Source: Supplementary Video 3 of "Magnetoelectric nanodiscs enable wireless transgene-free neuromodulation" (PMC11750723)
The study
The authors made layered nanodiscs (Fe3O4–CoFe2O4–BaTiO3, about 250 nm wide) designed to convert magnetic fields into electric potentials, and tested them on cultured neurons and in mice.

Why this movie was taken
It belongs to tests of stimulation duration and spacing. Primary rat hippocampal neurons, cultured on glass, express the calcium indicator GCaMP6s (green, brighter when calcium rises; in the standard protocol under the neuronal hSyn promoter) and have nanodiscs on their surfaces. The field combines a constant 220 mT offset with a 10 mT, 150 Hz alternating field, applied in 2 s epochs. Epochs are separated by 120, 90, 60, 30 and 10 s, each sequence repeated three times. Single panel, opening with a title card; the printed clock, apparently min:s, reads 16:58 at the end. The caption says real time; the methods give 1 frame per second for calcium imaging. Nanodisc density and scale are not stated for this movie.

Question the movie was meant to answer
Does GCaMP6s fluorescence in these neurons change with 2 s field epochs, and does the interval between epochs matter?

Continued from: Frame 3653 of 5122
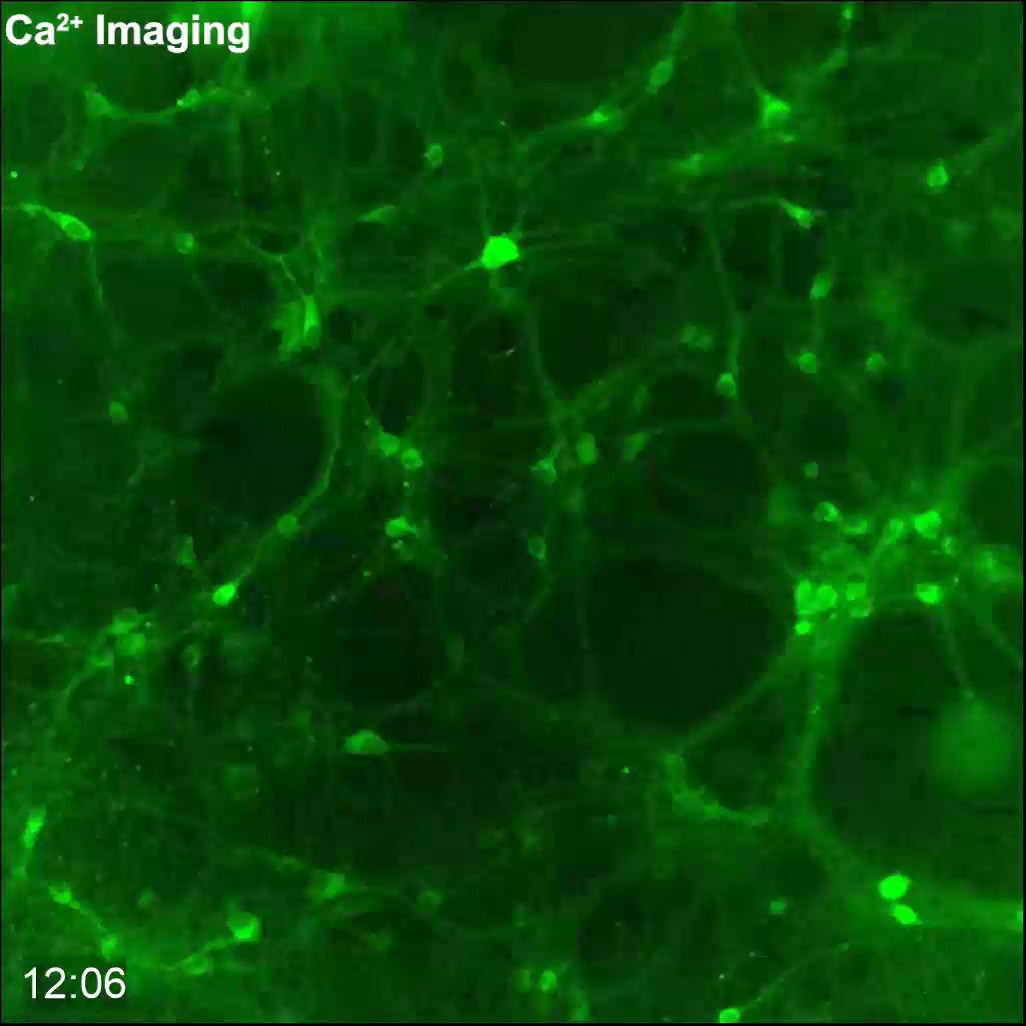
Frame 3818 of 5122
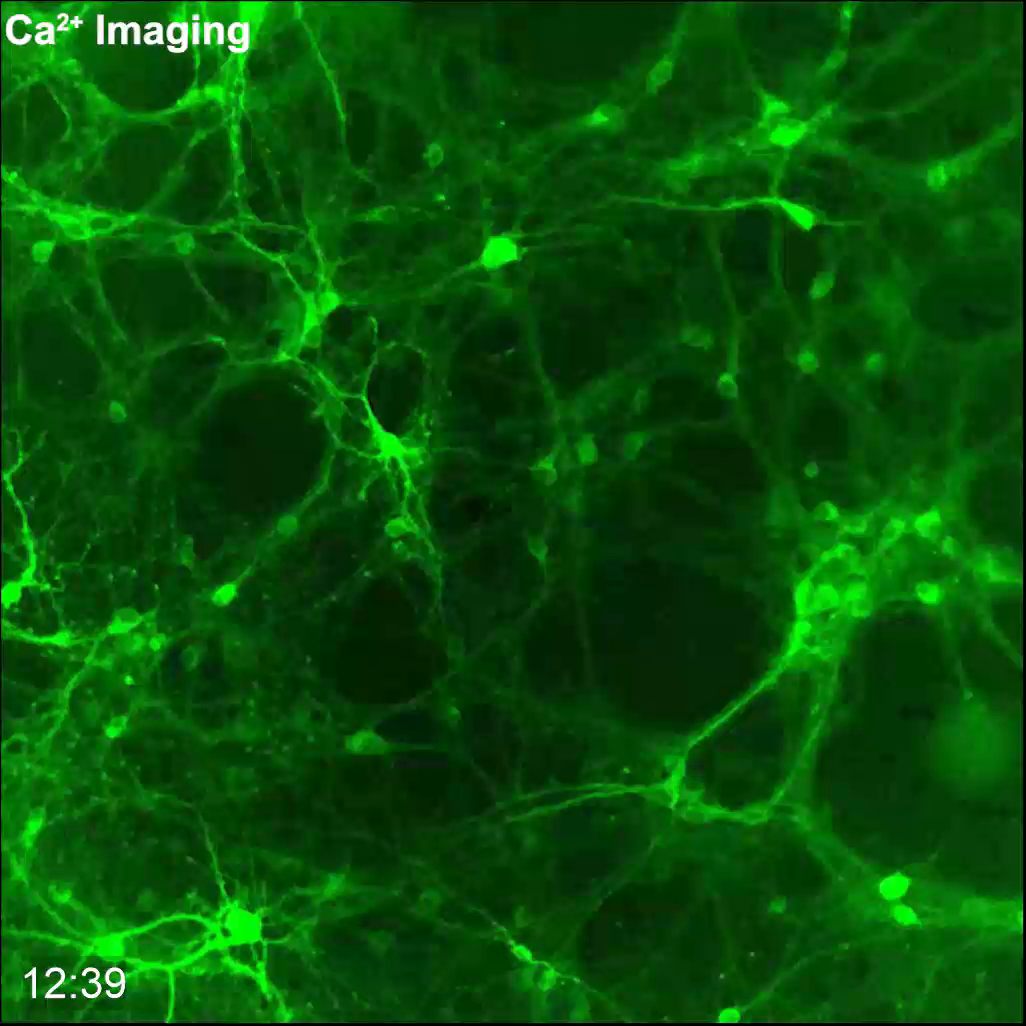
The network bursts spontaneously, is partly rekindled around the eighth epoch, and bursts again. At 12:08–12:10 GCaMP6s fills the lower-left, left-margin and left-of-centre neurons, the upper-left arbors, the soma beside the pair and the dense cluster, about 19% above rest, before any ON mark. The calcium is falling through 12:14, and at 12:15, with the field marked ON, it is still declining. At 12:17 the lower-left dendrites, the left-of-centre neuron, the cluster's processes and the elongated upper-right neuron brighten afresh by about 4% across the field, then dim by 12:19.

This small second rise, about 2 s after ON, is well timed for a response from cells still recovering from a burst. Such reactivation can also happen without the field, as at 05:56–05:59, so it stays tentative.

The cells are quiet by 12:23 and through 12:37. At 12:39 the core fires again with the upper-left arbors and the cluster, about 17% above rest. Coming 24 s after ON, this is probably spontaneous and shows how fast recurrent excitation recovers.

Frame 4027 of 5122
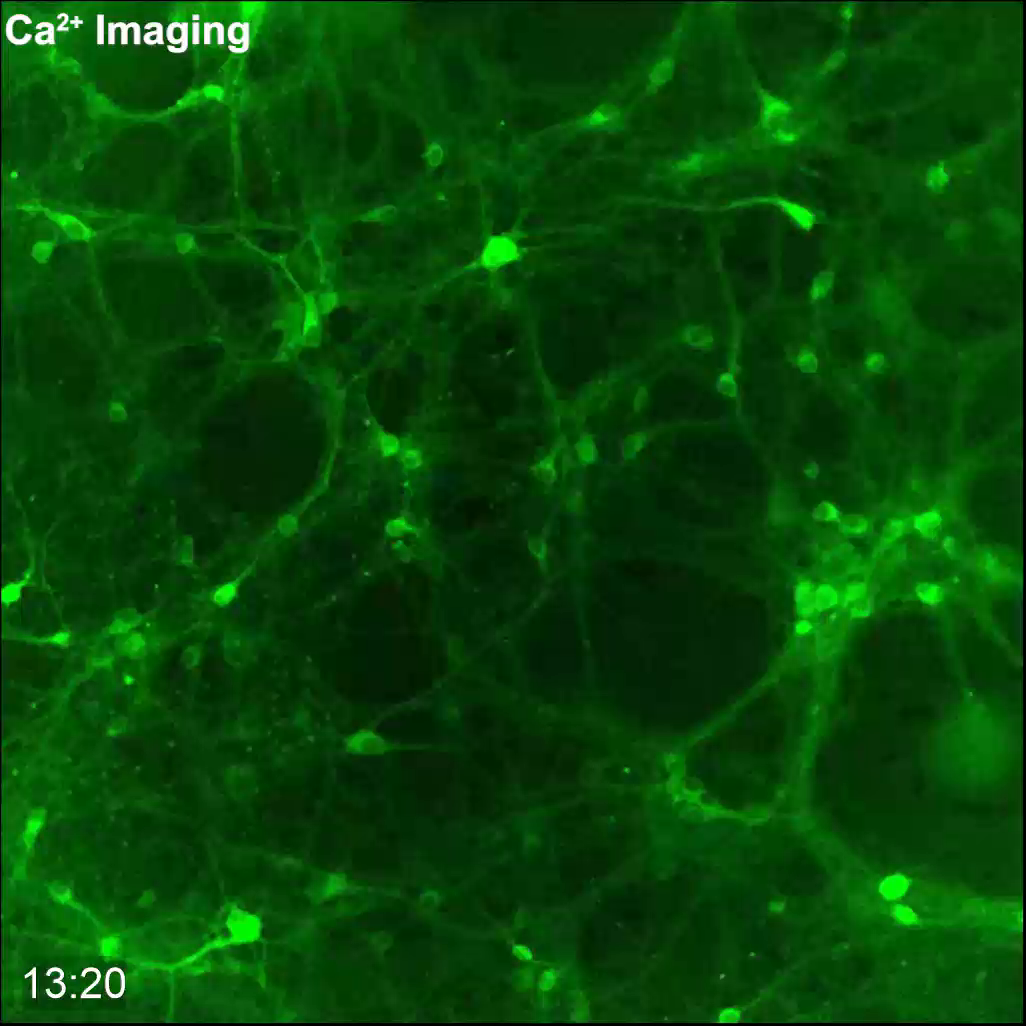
The network clears its calcium, fires a small spontaneous burst, and then brightens again with the ninth epoch. By 12:46 GCaMP6s has fallen sharply across the arbors lit at 12:39, so extrusion kept pace with a large load, and the network is quiet to 13:08. At 13:09–13:11 the left-margin and left-of-centre neurons and part of the dense cluster fire weakly, about 5% across the field, then dim.

At 13:17 the field is marked ON with the network near baseline. At 13:18 the left-margin, lower-left and left-of-centre neurons, the upper-left arbors, the soma beside the pair, the elongated upper-right neuron and the cluster's processes are bright, about 13% above rest. By 13:20 the dendrites are already dimming and mainly somata remain. The latency of about 2 s resembles the earlier field-associated bursts, while the amplitude is about half of theirs, perhaps because the core had fired 8 s before.

The spontaneous firing just before means coincidence cannot be excluded, but recruitment of the wider arbors right at the epoch makes this a good candidate response.

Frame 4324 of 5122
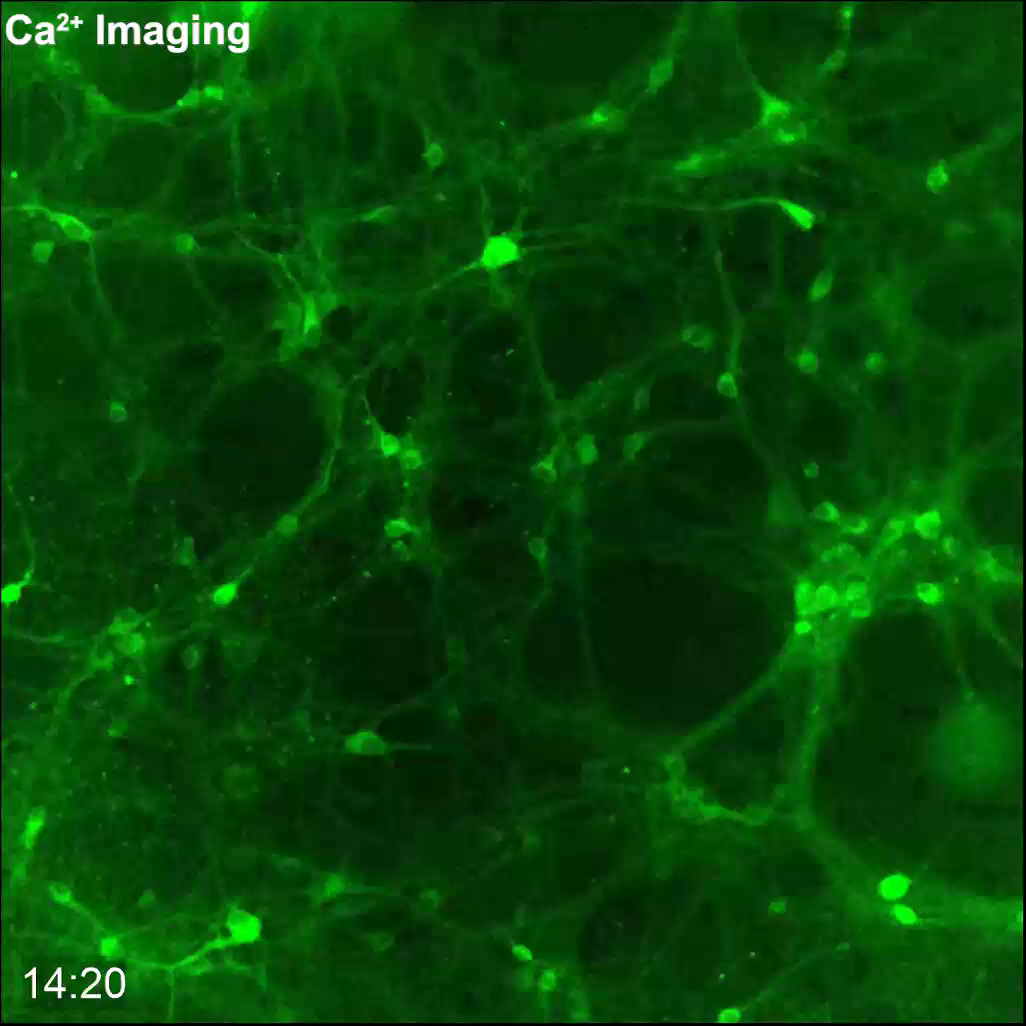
The core rests for most of 40 s, then fires for about 10 s and is still active when the tenth epoch arrives. GCaMP6s from 13:18 has dropped by 13:31; in between, at 13:27, the large upper-left-corner neuron and part of the dense cluster light while the core is dimming, another sign of activity outside the core. The network is quiet through 14:05.

From 14:07 the left-margin, lower-left and left-of-centre neurons and the cluster stay raised, peaking near 14:14 at about 9% across the field. Calcium held up this long suggests repeated firing rather than slow extrusion of one load, perhaps sustained by recurrent input.

At 14:18 the field is marked ON. Most core cells stay near the level they already had, but the upper-left soma and the soma beside the pair rise over the frame before. By 14:20 all are dimming, with the leaders still partly raised. Extra recruitment may reflect the field, yet it falls within ongoing spontaneous firing, so this epoch cannot be scored either way.

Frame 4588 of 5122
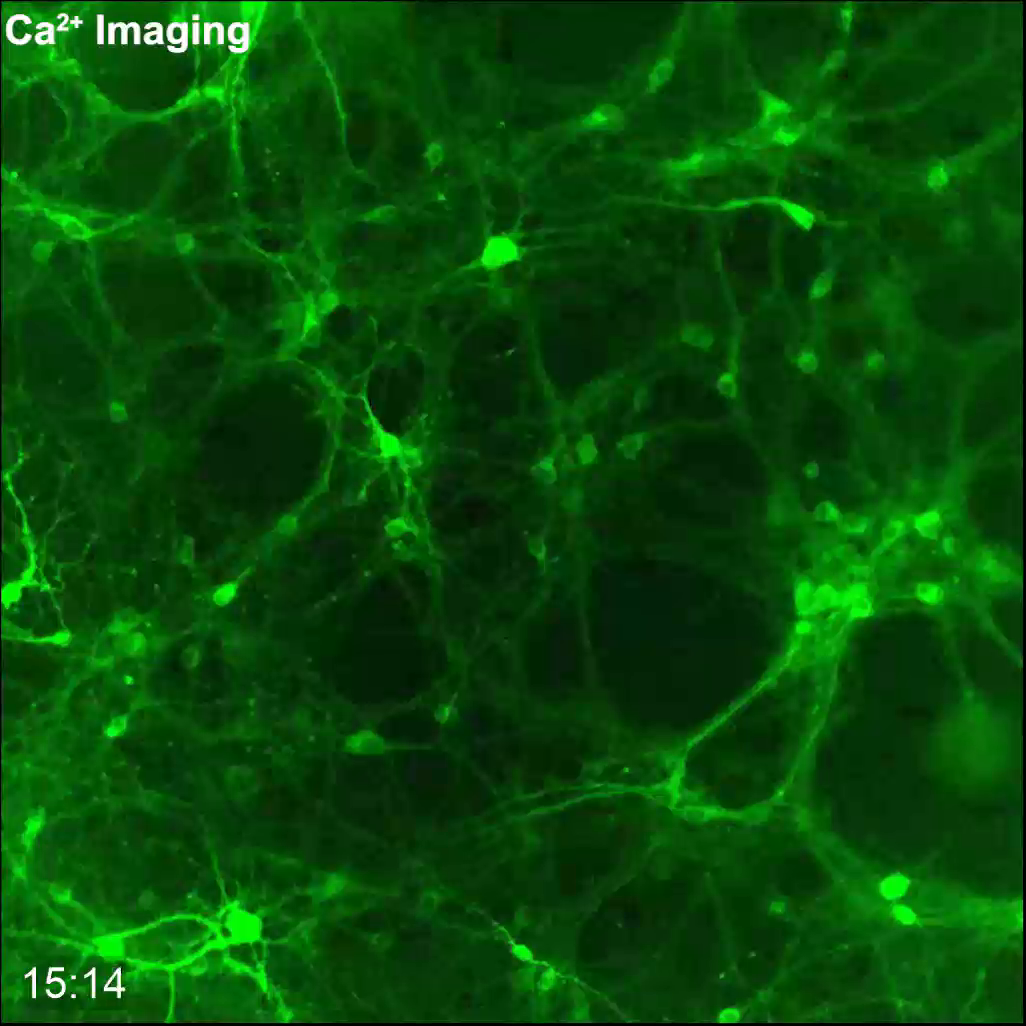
The core clears its calcium, stays silent through the eleventh epoch, and then takes part in a moderate network burst. By 14:29 the left-margin soma has almost vanished and the lower-left neuron has dimmed. At 14:41 a small neuron just below the left-margin one lights with its process and decays over about 10 s, so it can fire without its neighbour.

At 14:50, about 32 s after the tenth ON, the field is marked ON. No cell brightens then or by 14:54; the small left neuron merely goes on clearing calcium. The core had been quiet for about half a minute, so this epoch failed from rest.

At 15:12 the left-margin, lower-left and left-of-centre neurons rise, and at 15:14 GCaMP6s fills the lower-left neuron's dendrites, the small left-side arbors, upper-left neurites, a bottom-centre neuron and the processes below the dense cluster, about 12% above rest, with a brief rise in the cluster. Dendrites lit this fully suggest strong spiking with synaptic drive. Coming some 24 s after ON, the burst is probably spontaneous.

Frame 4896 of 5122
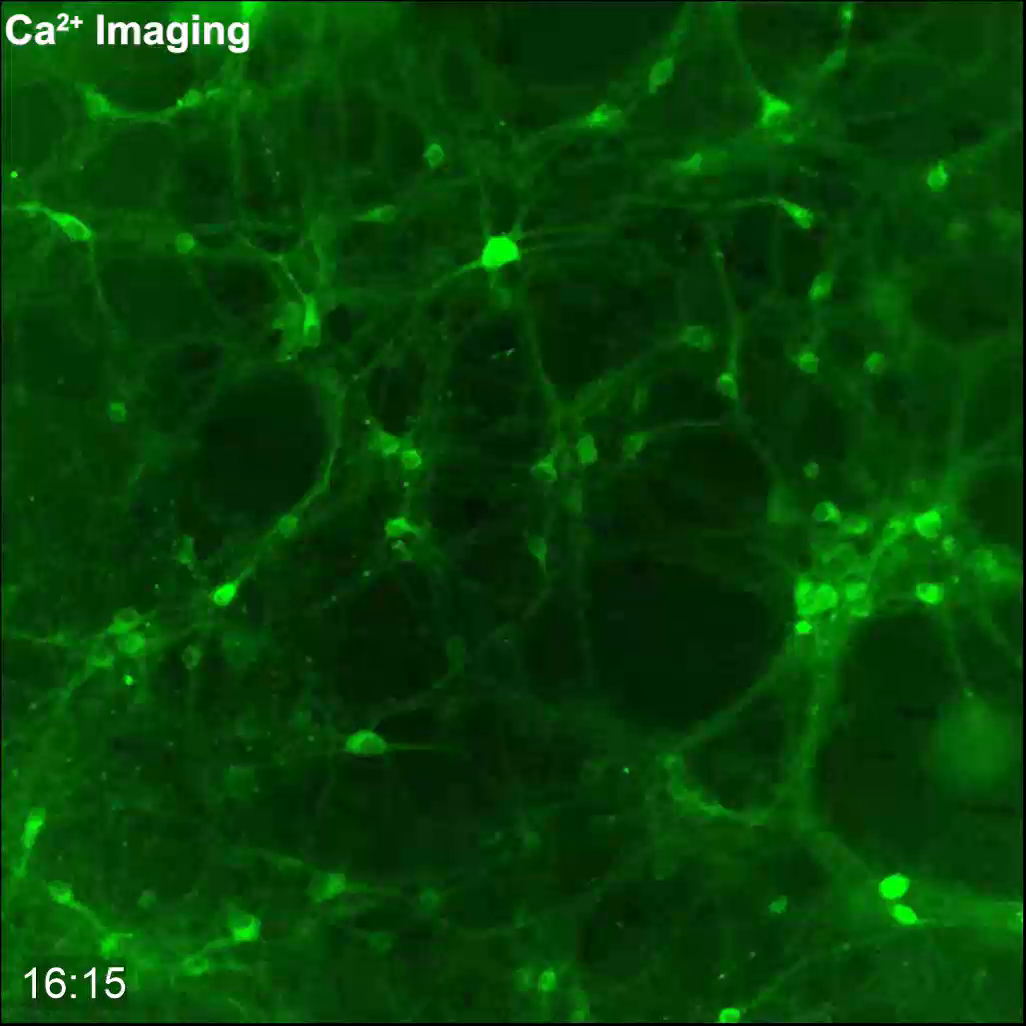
The network ignores one epoch, bursts spontaneously, brightens again after the next, and then shows a different group of neurons firing with the field. Calcium from 15:14 is largely cleared by 15:23, when the field is marked ON; no network rise follows through 15:42. At 15:44–15:46 GCaMP6s surges in the core, then the upper-left arbors, with the dense cluster, about 21% above rest, some 21 s after ON, so recurrent excitation probably ignited it.

At 15:53 the field is ON while that calcium is still falling. By 15:55 the cluster's processes and left-of-centre neuron rise again, and by 15:57 the core and upper-left arbors follow, about 9% above the level at ON. A weakened response is plausible, as is a spontaneous second burst.

At 16:06 the field is ON again, 13 s later. The neuron with long, thin dendrites and the large upper-left-corner neuron fill their whole arbors, having been dark at 16:04, while the core keeps dimming. These cells sat out the core bursts and have fired alone without the field, so the timing suggests, but does not prove, a field response in the second ensemble. The network is quiet at 16:15.

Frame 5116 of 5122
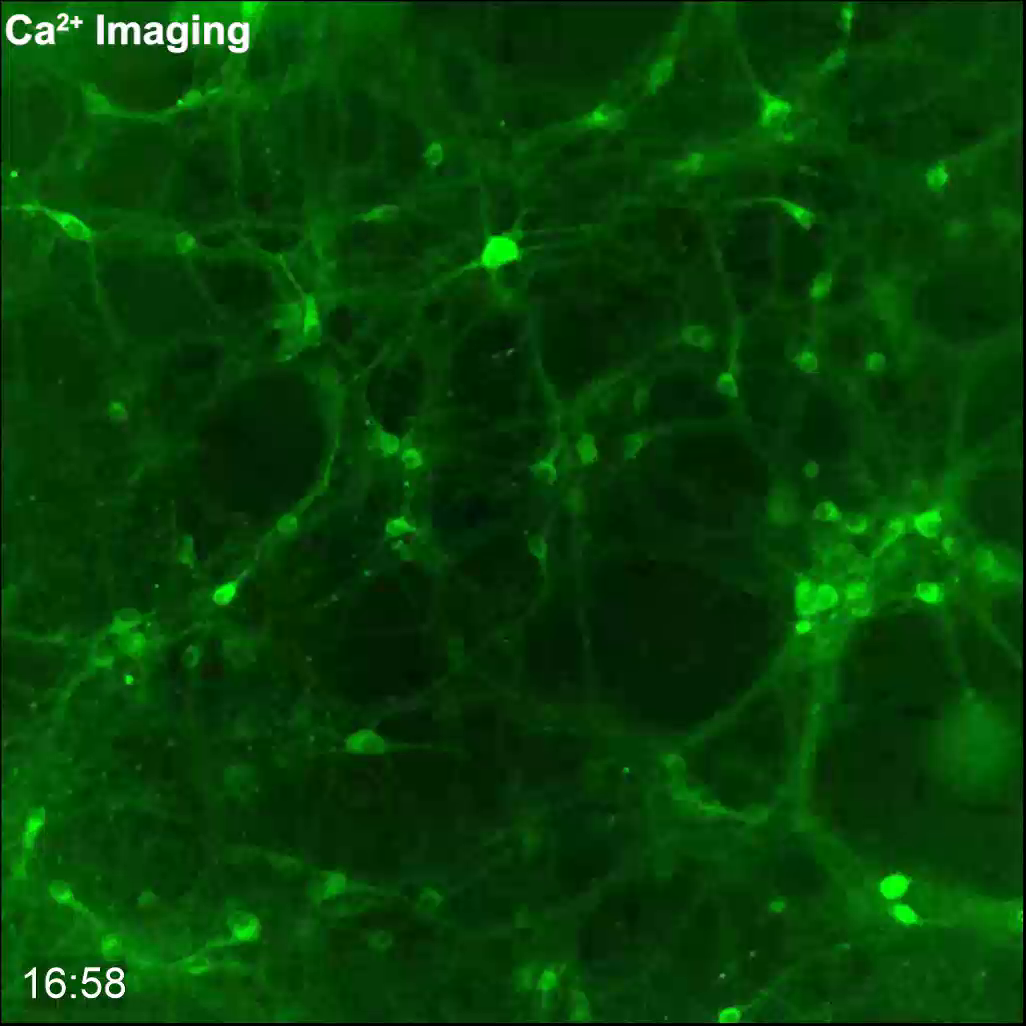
The network bursts at both of the last two epochs, then fires once more weakly and falls quiet. At 16:17, about 11 s after the previous ON, the field is marked ON and GCaMP6s already fills the core, the upper-left arbors, the soma beside the pair and the dense cluster, about 23% above rest, where all were at baseline at 16:15. By 16:22 only the lower-left soma and a few others hold a tail. At 16:27 the field is ON with the network near baseline, and by 16:29 the arbors and cluster fill again, about 17%, with a right-of-centre neuron lit through its forked dendrites. Synapses can therefore support broad firing after only about 10 s, so depression need not silence the network at this spacing.

At 16:38, about 11 s after ON and with no field marked, the core and cluster rise about 7% and clear within seconds, a reminder that spontaneous bursts continue. The network is quiet from about 16:45 to 16:58.

Two broad bursts locked to the last two marks support field-linked firing, although frequent spontaneous bursts still allow some coincidence.

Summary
These hippocampal neurons form a recurrent network. Spikes open voltage-gated calcium channels, synapses probably spread the excitation, and pumps and exchangers then clear the calcium; GCaMP6s reports the sum over seconds. In the proposed mechanism, field-strained nanodiscs depolarise the membrane they touch.

Sixteen epochs are marked. Broad bursts accompanied the first four (00:32, 02:36, 04:35, 06:32), raising the whole field 24–27%. The next three (08:07, 09:41, 11:12) drew no network response. At about 60 s spacing, 12:15 was followed by a small rekindling of a fading burst, 13:17 by a burst of about 13%, and 14:18 fell inside ongoing firing. At 30 s, 14:50 and 15:23 drew nothing, while 15:53 was followed by a moderate rise. At 10 s, 16:06 coincided with firing in a different group of neurons, and 16:17 and 16:27 with broad bursts.

Bursts of similar size also occurred without the field, including 01:42, 03:03, 05:20, 05:38, 05:56, 08:32, 09:21, 10:45, 12:10, 12:39, 15:14 and 15:46. The lower-left, left-margin and left-of-centre neurons recurred as a core, with the dense cluster joining. Dendritic calcium fell within a few seconds and somatic calcium within about 10–15 s. Resting signal drifted down by about a third, probably through bleaching.

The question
GCaMP6s does rise with many 2 s epochs, usually within about 2–4 s of ON. The average rise at the marked epochs is about five times that expected if the same schedule is shifted in time (about 0.2% of shifts do as well), so coincidence alone is unlikely, although it can explain single epochs. Responses are not graded with interval: reliable at 120 s, absent at 90 s, mixed at 60 and 30 s, and present again at 10 s. Simple fatigue does not fit, since 08:07 failed after about 70 s of rest while 16:27 succeeded about 11 s after the previous burst. Changing network excitability is a possible reason, but each spacing has only three trials, in one fixed order and one culture, so an effect of interval is not established. No disc-free control appears here. In companion movies, cells in TTX or in CNQX plus AP5 brightened at some marked epochs and also at unmarked times, so they do not by themselves settle direct against synaptic drive.

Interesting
Leader neurons: in several spontaneous bursts (01:42, 03:03, 05:20, 09:21, 15:46) the left-margin and other core neurons rose about 2 s before the upper-left soma and the soma beside the pair. Small bursts (11:45, 11:54) stopped at the core. Leader neurons that fire early and respond readily to stimulation are known in cortical cultures [PMC5567348]. Moderate confidence in the order, limited by sampling near 2 s. Faster imaging, or silencing the leaders, would test it.

A second ensemble: the thin-dendrite neuron fired with its elongated neighbour at 05:30, after sitting out the 05:20 burst, and with the upper-left-corner neuron at 16:06, while the core was quiet or dimming. The elongated and corner neurons also fired close together at 06:50–06:51. They could share input or gap junctions, and might be interneurons. I am fairly sure of the pattern and unsure of the cause. GAD67 staining, paired recording and gap-junction blockers would help.

Unequal resting signal: the upper-left soma is almost invisible at rest (04:33, 16:58) yet clear at 12:39, whereas a round central soma stays close to display saturation throughout, so it could not show a rise even if it fired. High expression, high resting calcium or poor health could make it bright. Ratiometric calcium imaging, lower exposure, ionomycin calibration and viability staining would separate these.

